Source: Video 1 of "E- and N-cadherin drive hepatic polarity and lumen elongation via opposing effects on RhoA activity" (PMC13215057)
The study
The authors use Can 10, a rat hepatocyte cell line, to ask how two cell-adhesion proteins, E-cadherin and N-cadherin, and the small GTPase RhoA contribute to hepatocyte polarity and to bile canaliculi (BCs), the narrow apical lumens shared by neighbouring hepatocytes.

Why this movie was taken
To follow RhoA activity in live cells that already have a BC while one of them divides. No knockdown or drug is described for this movie. The cells express dimeric-Tomato-2xrGBD (red), a probe that binds the active, GTP-bound form of RhoA; brighter local signal is read as more active RhoA. There is no separate marker for the BC, DNA or membrane; the paper says the BC appears as a dark space between adjacent cells. Single panel, spinning disk confocal, one image every 10 min. The printed clock (hh:mm) runs from -01:00 to 01:00; time zero is set relative to the division, though its exact definition is not given. Scale bar 10 µm.

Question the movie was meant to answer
Where is active RhoA found in cells sharing a BC, and does its location or level change as a cell divides?

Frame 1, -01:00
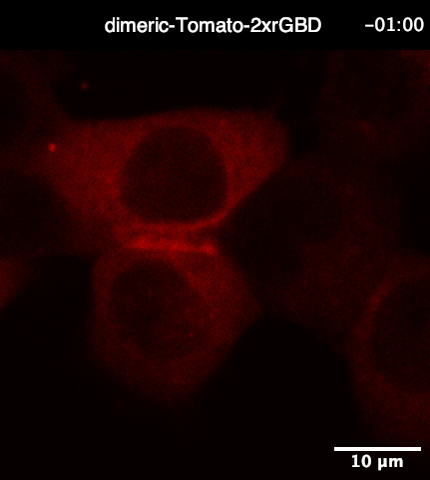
Hepatocytes share their apical surface with a neighbour: each cell contributes a patch of membrane to a narrow lumen, the bile canaliculus, sealed at its edges by junctions. In other work, active RhoA drives formins and ROCK–myosin II, which build and tense the actin cortex, including the one around canaliculi. A dividing cell also needs RhoA, for mitotic rounding and then for the cytokinetic ring, so this movie can show whether the canalicular pool persists, weakens or is joined by a new one as one partner divides.

An hour before time zero, both partners appear to be in interphase, because each keeps a large, smooth-edged nucleus that excludes most of the probe, and neither has rounded up. The rGBD probe is diffuse in the cytoplasm, as expected for a soluble sensor with much of it unbound, but it concentrates in a band about 10 µm long where the two cells meet, while their free edges show no comparable enrichment. Active RhoA is therefore probably already focused at the shared contact, although two closely apposed cortices could add to the brightness. The canaliculus likely lies along this band, but no clear dark lumen is resolved here, so I can't yet separate apical from lateral membrane.

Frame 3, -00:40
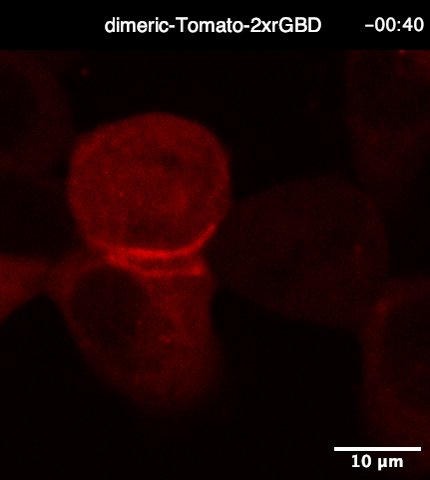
The upper partner has entered mitosis, and its active RhoA stays focused on the side facing its neighbour. Its nuclear envelope has broken down, since the probe now fills the region the nucleus had excluded, and it has rounded from a spread polygon into a near-sphere, mostly within the last ten minutes. In other cells, Ect2-driven RhoA and myosin II stiffen the cortex for this rounding. Here the rGBD signal is much weaker on the free cortex than along the contact, so the cell probably keeps its polarized RhoA pool as it rounds. The lower partner keeps its nucleus and remains in interphase.

The single contact band now resolves into two bright lines around a narrow, dimmer gap, plausibly the canaliculus bordered by both cells' cortices, though a thin strip of cytoplasm could look similar. The upper line continues along the flank beside a dim neighbour, so overlapping cortices alone are unlikely to explain it. No furrow has formed.

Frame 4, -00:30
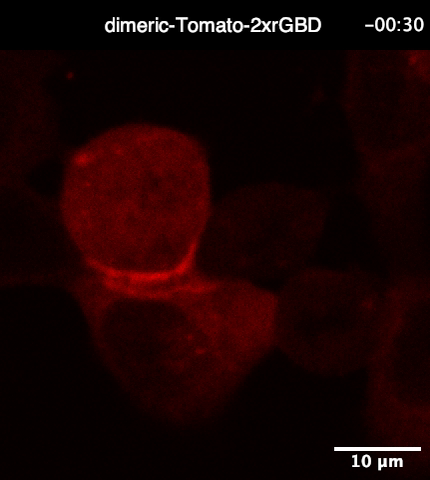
The upper partner stays in mitosis and keeps its active RhoA polarized toward its neighbour. It is still round, with no re-formed nucleus and no furrow, so it is probably before anaphase. The rGBD signal forms a cup along the shared side, its flank arm persisting, while most of the free cortex stays weak. A pool lasting at least ten minutes in mitosis argues against a brief leftover from interphase. The lower partner keeps its own fainter line across a narrow gap, now broken into small dim pockets; these could be canalicular lumen or folds in the contact.

The dim neighbour has probably divided: one large cell without a clear nucleus has been replaced by two smaller ones, though a focus shift could reveal a second cell. The interphase partner has meanwhile spread a broad shoulder toward them, perhaps into space they freed. The probe is too weak in that pair to show whether a RhoA ring formed, and ten-minute sampling could miss it.

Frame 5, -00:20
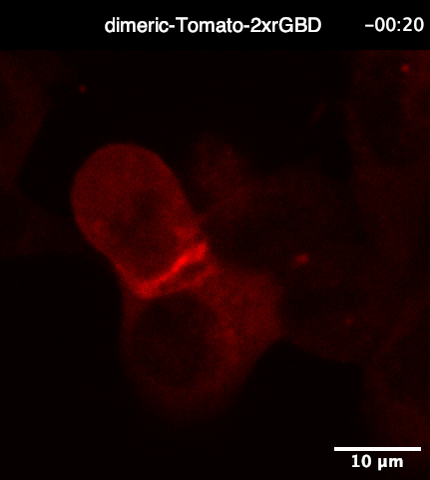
The upper partner has probably begun to divide, and its active RhoA stays at the neighbour contact throughout. Its profile has lost about 30% of its area, from roughly 250 to 175 µm², because it narrowed from about 17 to 13 µm without lengthening, and a small, blurred body has appeared beside its flank. That body carries more than twice the probe signal of the dim pair, whose two cells are both still visible, so it is probably the emerging sister, lying mostly out of the focal plane. A focus shift alone explains this less well, because the undivided partner's nucleus has not shrunk. The daughters would then be separating roughly along the contact rather than away from it. A dim, soft-edged zone inside the cell could be segregating chromosomes; it lacks the sharp rim of a re-formed nucleus.

The rGBD band is now brightest at the end nearest the blurred body, with a short streak on the same flank. This could be part of a cytokinetic ring joining the canalicular pool, but no paired enrichment marks an equator. The two partners' bright lines converge at one end and enclose a lens-shaped dark pocket toward the other, which makes a canalicular lumen more likely than a cytoplasmic strip. Both cells thus probably keep RhoA-driven cortical tension around a shared lumen.

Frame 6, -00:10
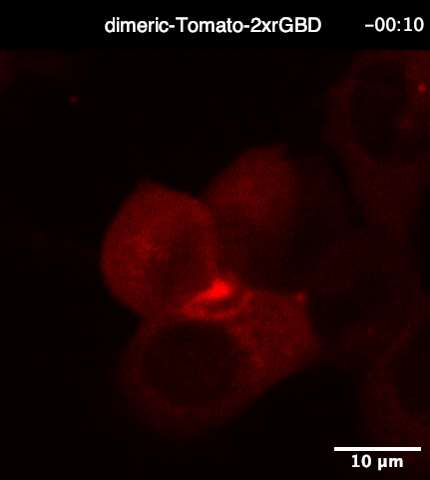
The upper partner is completing division, and active RhoA has gathered at one spot instead of lining its whole side. A second rounded cell now stands beside the first, where the blurred body emerged ten minutes ago. Its probe signal is several times that of the dim neighbours, which remain visible as separate cells, so the two are most likely sisters. The left cell's profile is now about 60% of the rounded mother's, as expected if cytoplasm has been shared out. Neither sister shows a sharply bounded nucleus yet.

The rGBD signal has condensed into a saturated focus about 2–3 µm across, where the sisters and the interphase partner meet beside the canaliculus. The free surface carries a notch at the other end of the sisters' boundary. A furrow cutting mainly inward from the free surface would give this arrangement, with the RhoA ring or young midbody ending near the apical membrane, as in some other polarized epithelia. The right sister's lower part is poorly focused, however, so a furrow on the canalicular side could be hidden, and a tensed three-cell junction could add to the focus.

The lumen persists as a dark slit cupped by the interphase partner's rGBD line, so canalicular RhoA activity probably continues there.

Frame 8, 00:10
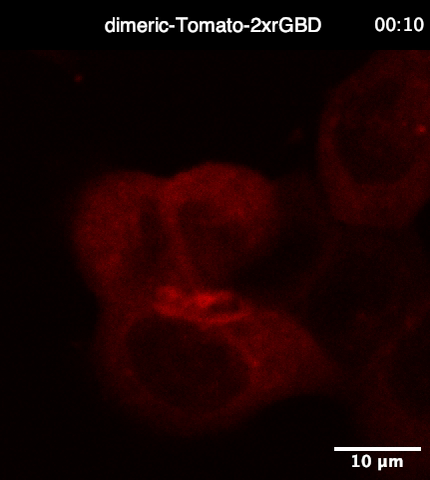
The dividing cell has most likely completed cytokinesis, leaving two daughters that border the canaliculus side by side. The paired cells are similar in probe level, and each now has a darker zone beside their shared boundary, probably a re-forming nucleus. The boundary runs from the notch in the free surface to the canaliculus, which fits a furrow cutting mainly from the free side and ending near the apical membrane.

The intense rGBD focus shrank sharply within ten minutes and then more slowly, leaving a knot beside the lumen. This is expected if RhoA is switched off after ring closure, although a midbody leaving the focal plane would look similar. Active RhoA again spans about 10 µm of the contact, rimming a dark pocket and forming a second knot beneath the left daughter. The new daughter–daughter boundary shows no comparable enrichment. The canalicular pool thus probably persists through division, with both daughters keeping access to the lumen.

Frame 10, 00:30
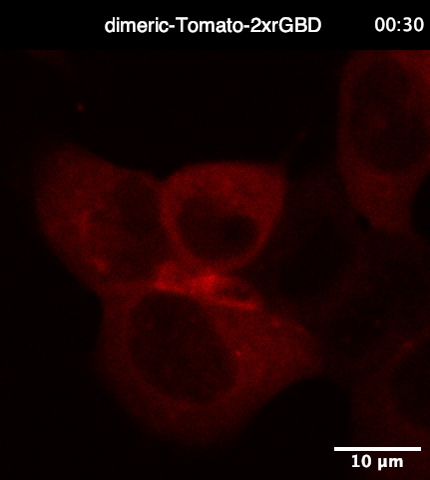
Both daughters are returning to interphase, while active RhoA stays concentrated around the canaliculus. The right daughter now has a large, sharply bounded nucleus, and the left daughter's narrow dark slit has widened into a broader, softer nuclear zone. This growth strongly supports completed division; nuclear import and chromatin decondensation probably drive it. The left daughter has also spread outward over its free side, as expected when mitotic cortical tension relaxes and adhesion resumes.

The rGBD band keeps roughly its length and brightness and still rims a dark pocket. Neither the daughter–daughter boundary nor the left daughter's outer contact with the interphase partner is comparably bright, so cell contact alone does not explain the enrichment. The daughters' boundary now meets the band near its left end, placing most of the band beneath the right daughter. My suggestion that both daughters retain lumen access is therefore less secure: canalicular inheritance may be unequal, although the left daughter could reach the lumen outside this plane.

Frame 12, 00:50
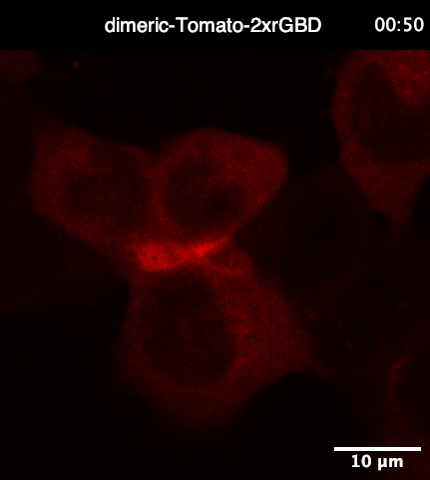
Both daughters continue back into interphase, and active RhoA stays concentrated at the canalicular contact. The left daughter now shows a broad nuclear zone close in size to its sister's, which further supports completed division. The rGBD signal has strengthened toward the left end of the band while the daughters' cytoplasm has, if anything, dimmed. More probe in the cytoplasm therefore does not explain it, and RhoA activity or folded apical cortex has probably built up there.

This bright patch now extends beneath the left daughter as well as the daughters' boundary, making shared lumen access more plausible than at 00:30. A tiny dark spot inside it could be a second lumen profile or a fold. At the other end, the sharply rimmed pocket became a dimmer wedge with a fainter partner-side rim; remodelling or a focus shift could cause this.

The interphase partner's left shoulder has drawn inward, shortening its contact with the left daughter to roughly the RhoA-rich zone. Canalicular tension could help pull it in, but ordinary retraction would look the same.

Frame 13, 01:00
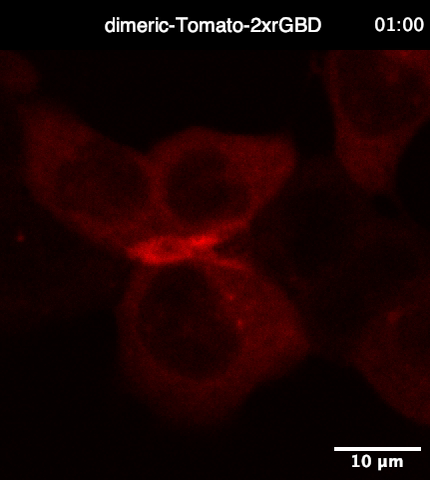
Both daughters are settling into interphase while active RhoA remains focused where they meet their undivided partner. Each daughter has a large nucleus and is spreading at its outer end, as expected when mitotic cortical tension relaxes. The intense rGBD band still spans about 10 µm, now beneath both daughters, whereas their mutual boundary remains comparatively weak. This makes shared canalicular access more plausible, without proving it.

The tiny dark spot in the band has persisted for ten minutes and shifted with it, so a small lumen, or a stable fold, is likelier than noise. At the other end, the right daughter's and partner's RhoA-rich edges now diverge around a wedge that looks open toward the very dim neighbour. That neighbour may be pushing between them, so I am less sure that the wedge at this end is lumen.

Overall, a focused RhoA pool is visible at this contact before, during and after division; its level and shape vary, probably partly with focus.

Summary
Hepatocytes share a canaliculus through apposed apical membranes. In other work, active RhoA drives the formins and myosin II that tense the cortex around this lumen, and it also powers mitotic rounding and the cytokinetic ring. At -01:00, two interphase partners had active RhoA focused along a contact about 10 µm long. By -00:40 the upper partner had lost its nuclear boundary and rounded, yet at -00:30 it still carried a RhoA-rich cup facing its partner. By -00:20 it had probably begun to divide: its profile lost about 30% of its area, and a blurred sister emerged beside it while a lens-shaped dark pocket, probably lumen, lay within the contact. At -00:10 two sisters stood side by side and active RhoA gathered into an intense focus at the canalicular end of their boundary, probably a closing ring or young midbody joined to the canalicular pool. By 00:10 the focus had faded to a knot and division was probably complete. Nuclei re-formed between 00:10 and 00:50, the right daughter's appearing sharply bounded first. By 01:00 the daughters were spreading, and a RhoA-rich band lay between them and the undivided partner.

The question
The movie answers this partly. Active RhoA is concentrated where the partners meet, probably around their canaliculus, before division (-01:00), in mitosis (-00:30) and afterwards (00:30, 01:00). It does change: the pool forms a cup in mitosis, brightens toward the emerging sister at -00:20, condenses beside the division site at -00:10, then spreads along the contact again. I see no move of the whole pool to the division plane, because the partner's rim persists at -00:10. A control division in a companion movie of the same study likewise keeps a RhoA-rich band at the neighbour contact throughout. The answer is limited by the lack of a lumen or membrane marker, a single focal plane, ten-minute sampling and only one division of a cell sharing this contact. Levels cannot be compared reliably, since focus, probe concentration and overlapping cortices also affect brightness. The probe's domain also binds RhoB and RhoC [PMC8445605], so their activity could contribute.

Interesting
First, the furrow may cut mainly from the free surface toward the canaliculus, since the notch and the RhoA focus lie at opposite ends of the daughters' boundary (-00:10). This could keep the lumen sealed during division. My confidence is low to moderate, because one sister's canalicular end was poorly focused; fast three-dimensional imaging with myosin II, ZO-1 and midbody markers would test it.

Second, most of the rounded cell's free cortex showed little RhoA enrichment compared with its contact (-00:40, -00:30). Rounding may need only modest RhoA activity there, or the probe may miss it. I am fairly sure of the asymmetry but not its cause; a membrane reference, a binding-dead probe and Ect2 inhibition would help.

Third, the daughters' mutual boundary stayed weak for about an hour, while the bright band lay mostly under the right daughter at 00:30 and under both by 01:00. In HepG2 cells, more than 75% of divisions leave the old lumen to only one daughter, and the other can build a new one with its neighbour [PMC3866089]. Sharing the old lumen here would therefore be the less usual outcome for a hepatocyte line, and unequal inheritance remains possible. Confidence is low; longer imaging with an apical marker and a lumen-filling dye would test it.

